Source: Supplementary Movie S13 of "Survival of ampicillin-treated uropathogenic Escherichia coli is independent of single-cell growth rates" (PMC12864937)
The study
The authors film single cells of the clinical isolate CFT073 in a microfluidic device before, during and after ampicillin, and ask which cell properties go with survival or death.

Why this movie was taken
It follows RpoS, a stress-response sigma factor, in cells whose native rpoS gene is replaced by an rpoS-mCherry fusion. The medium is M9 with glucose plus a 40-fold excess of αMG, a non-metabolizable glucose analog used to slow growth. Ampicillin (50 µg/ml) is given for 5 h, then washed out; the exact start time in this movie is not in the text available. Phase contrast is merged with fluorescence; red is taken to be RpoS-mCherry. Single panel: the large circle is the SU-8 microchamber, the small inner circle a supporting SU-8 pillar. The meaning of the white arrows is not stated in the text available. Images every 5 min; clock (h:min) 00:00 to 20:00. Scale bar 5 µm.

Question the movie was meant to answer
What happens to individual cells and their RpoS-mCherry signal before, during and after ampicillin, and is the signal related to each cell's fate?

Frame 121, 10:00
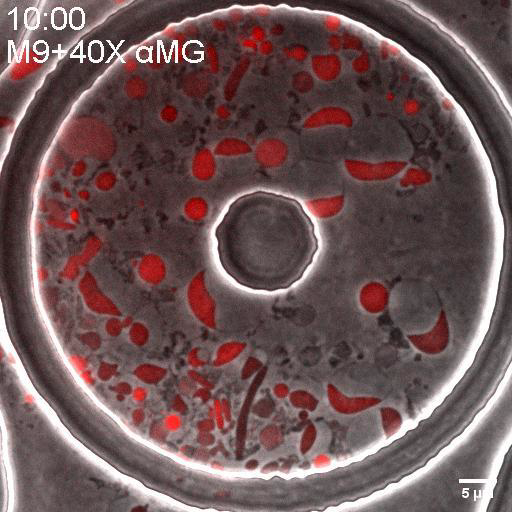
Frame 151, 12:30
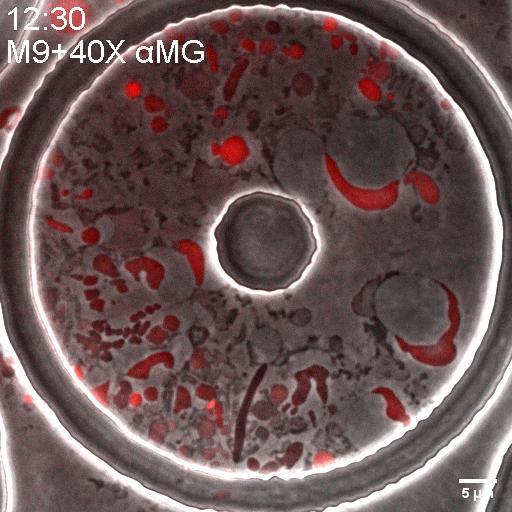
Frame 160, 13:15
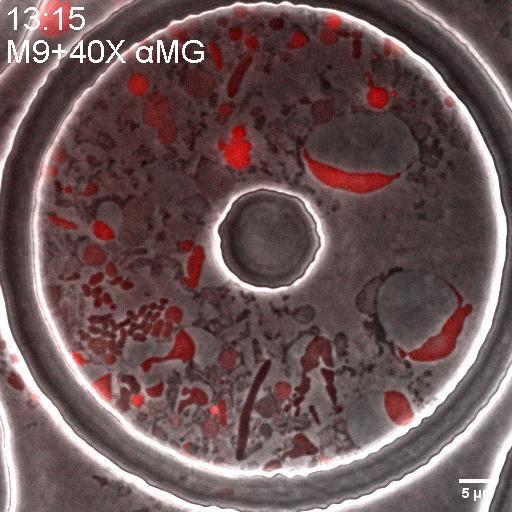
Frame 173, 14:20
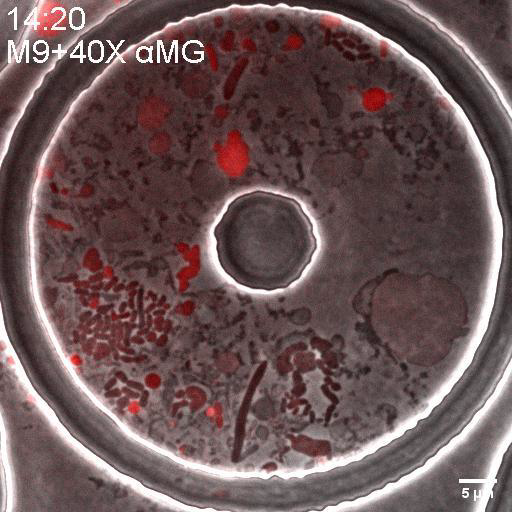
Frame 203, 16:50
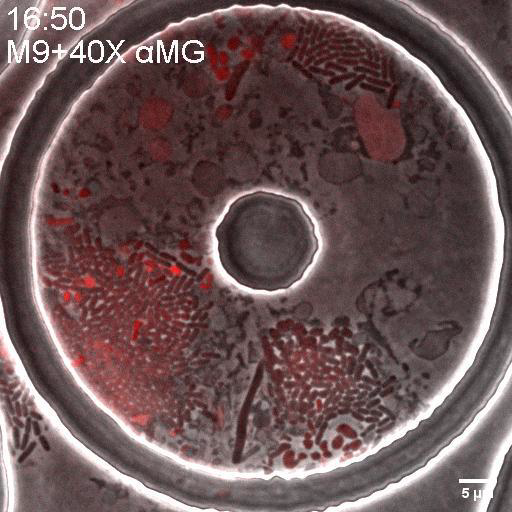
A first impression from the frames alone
Two-step death: RpoS-mCherry suddenly fills a previously pale sphere before the cell is lost. Near 11:55, 13:20 and 14:10 dense, RpoS-rich cytoplasm beside a pale sphere is replaced by faint, even RpoS-mCherry filling the round outline. At 13:40 the large giant still has a bright crescent, at 14:15 it is evenly filled, and at 14:50 it is collapsed. A free soluble protein would leave the field well within one frame interval, so something still confines it. Inference: the inner membrane ruptured into a swollen periplasm while the outer membrane briefly held. Wall-deficient E. coli with a vast periplasm is reported (PMC7991099). The ordered failure of the two membranes, read out by a cytoplasmic reporter, is the part that merits attention.

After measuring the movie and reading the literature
Dying giant cells spill inward before they burst
In 4 of 11 giant bacteria that could be clearly sorted in one movie after ampicillin, the dense cell body abruptly spread its fluorescent protein evenly through the clear sphere attached to it, which held about all of it for roughly 5-30 minutes before the signal was lost.

After ampicillin, many CFT073 cells in this movie become two-part giants: a dense, red body pressed against a pale sphere. The first reader saw pale spheres turn evenly and faintly red before being lost. That is correct at frames 144, 161 and 171, and I found a fourth case at 120.

It is one outcome of three. Of 11 cells I could sort by eye, 4 filled, 3 lost the pale sphere first while the body rounded up and stayed bright, and 4 lost the body with no visible filling. The list is not exhaustive.

What decides between mechanisms is missing: there is no membrane or periplasmic marker, so the membranes cannot be named from these pixels.

What is seen is that the protein stays. The signal after filling is 1.10, 1.04, 1.18 and 1.02 times that before it (residual signal subtracted; C is noisy), and in 3 of 3 cells tested the level matches dilution of the body into the whole outline. The filled state lasts roughly 5-30 minutes.

The best reading is that the inner membrane opens into a swollen periplasm while the outer membrane holds. E. coli with a vast periplasm under beta-lactams is published (PMC7991099). A leftover inner line is visible in 1 of the 4 cells.

Several results go against it or do not help. Conservation and dilution would also follow if the cytoplasm swelled with its membrane unbroken; a roughly fourfold gain in area within five minutes argues against this, but stored membrane is possible. At frame 150 a body empties while its sphere stays unfilled. A cell that lost its pale sphere at 119 later paled and enlarged while keeping about 90% of its signal, which is hard to square with a permanently lost outer membrane.

Other movies give no fully equivalent repeat. In S7 one YFP body spread with its signal kept and lasted about three hours, but its pale sphere was not resolved beforehand. In S12 two bodies became even spheres and then brightened, and conservation held in only one, with clipping. S15 showed no clear case.

Fig. 5 and Fig. 3, the text passages and the supplement legends I read do not report the step; supplementary figure images were not viewed. If the reading is right, loss of fluorescence dates the second failure in the filled cells. I call it a new case of a known kind: four cells in one movie, cause untested.

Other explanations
1. The cytoplasm swells with an unbroken inner membrane until it fills the sphere (about 22%). It also keeps the signal and gives dilution, so those two tests do not separate it from the best reading. Against: the outline is roughly four times the crescent area in A-C (masks slightly dilated), reached within 5 min, more than a bilayer can stretch unless membrane is stored in folds; residual line in A; collapse soon after. For: brightening in S12, long-lived bodies in S7 and S12, and the frame-133 cell. Late mCherry maturation could explain the brightening, but was not tested.
2. The pale sphere is a vacuole lined by inner membrane (about 9%). Against: in 3 of 11 cells the sphere is lost while the body stays bright, and it lies to one side. Not excluded: no marker.
3. Artefact of focus, scaling, splice or overlap (under 4%). Against: neighbours unchanged, four separate times, signal kept.

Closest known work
Nearest, opened at keyword passages: PMC7991099. E. coli in PenG or cefsulodin under a 1.1 um ceiling become large spheres with a vast periplasm; low Mg2+ enlarges it and cells lyse; with an LpxC inhibitor the outer membrane 'popped' and cells then lysed. Same: the compartment, the drug class, outer-first loss. Left as new: a cytoplasmic reporter filling the pale sphere, with signal measured as kept, in 4 cells.
Also opened at passages: PMC12074638, RpoS-mCherry E. coli with L-form-like persisters under ampicillin, no such step in the passages read; PMC8372035, rupture after bulging, no giant periplasm.
Abstract only: PMC7264237 (vacuoles in enlarged spheroplasts); PMC11612287 (complement, outer-membrane damage before lysis).

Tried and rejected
Automatic finding of filling events: mostly moving cells, so no rate is given. The lumen value at frame 152 in the frame-150 cell was dropped because the sphere had gone and a neighbour moved in. The frame-133 cell was not counted as filling because no pale lumen was visible beforehand, and is reported as evidence against. S12 was not used as a conservation test because of clipping and brightening. Lumen phase fell by only 1-6 units in B, C and D, too little to identify membranes. The literature search was limited and many hits were unrelated, so absence from print is not established. Withdrawn from the first version: S7 as a clean repeat, and A's ratio of 1.05.

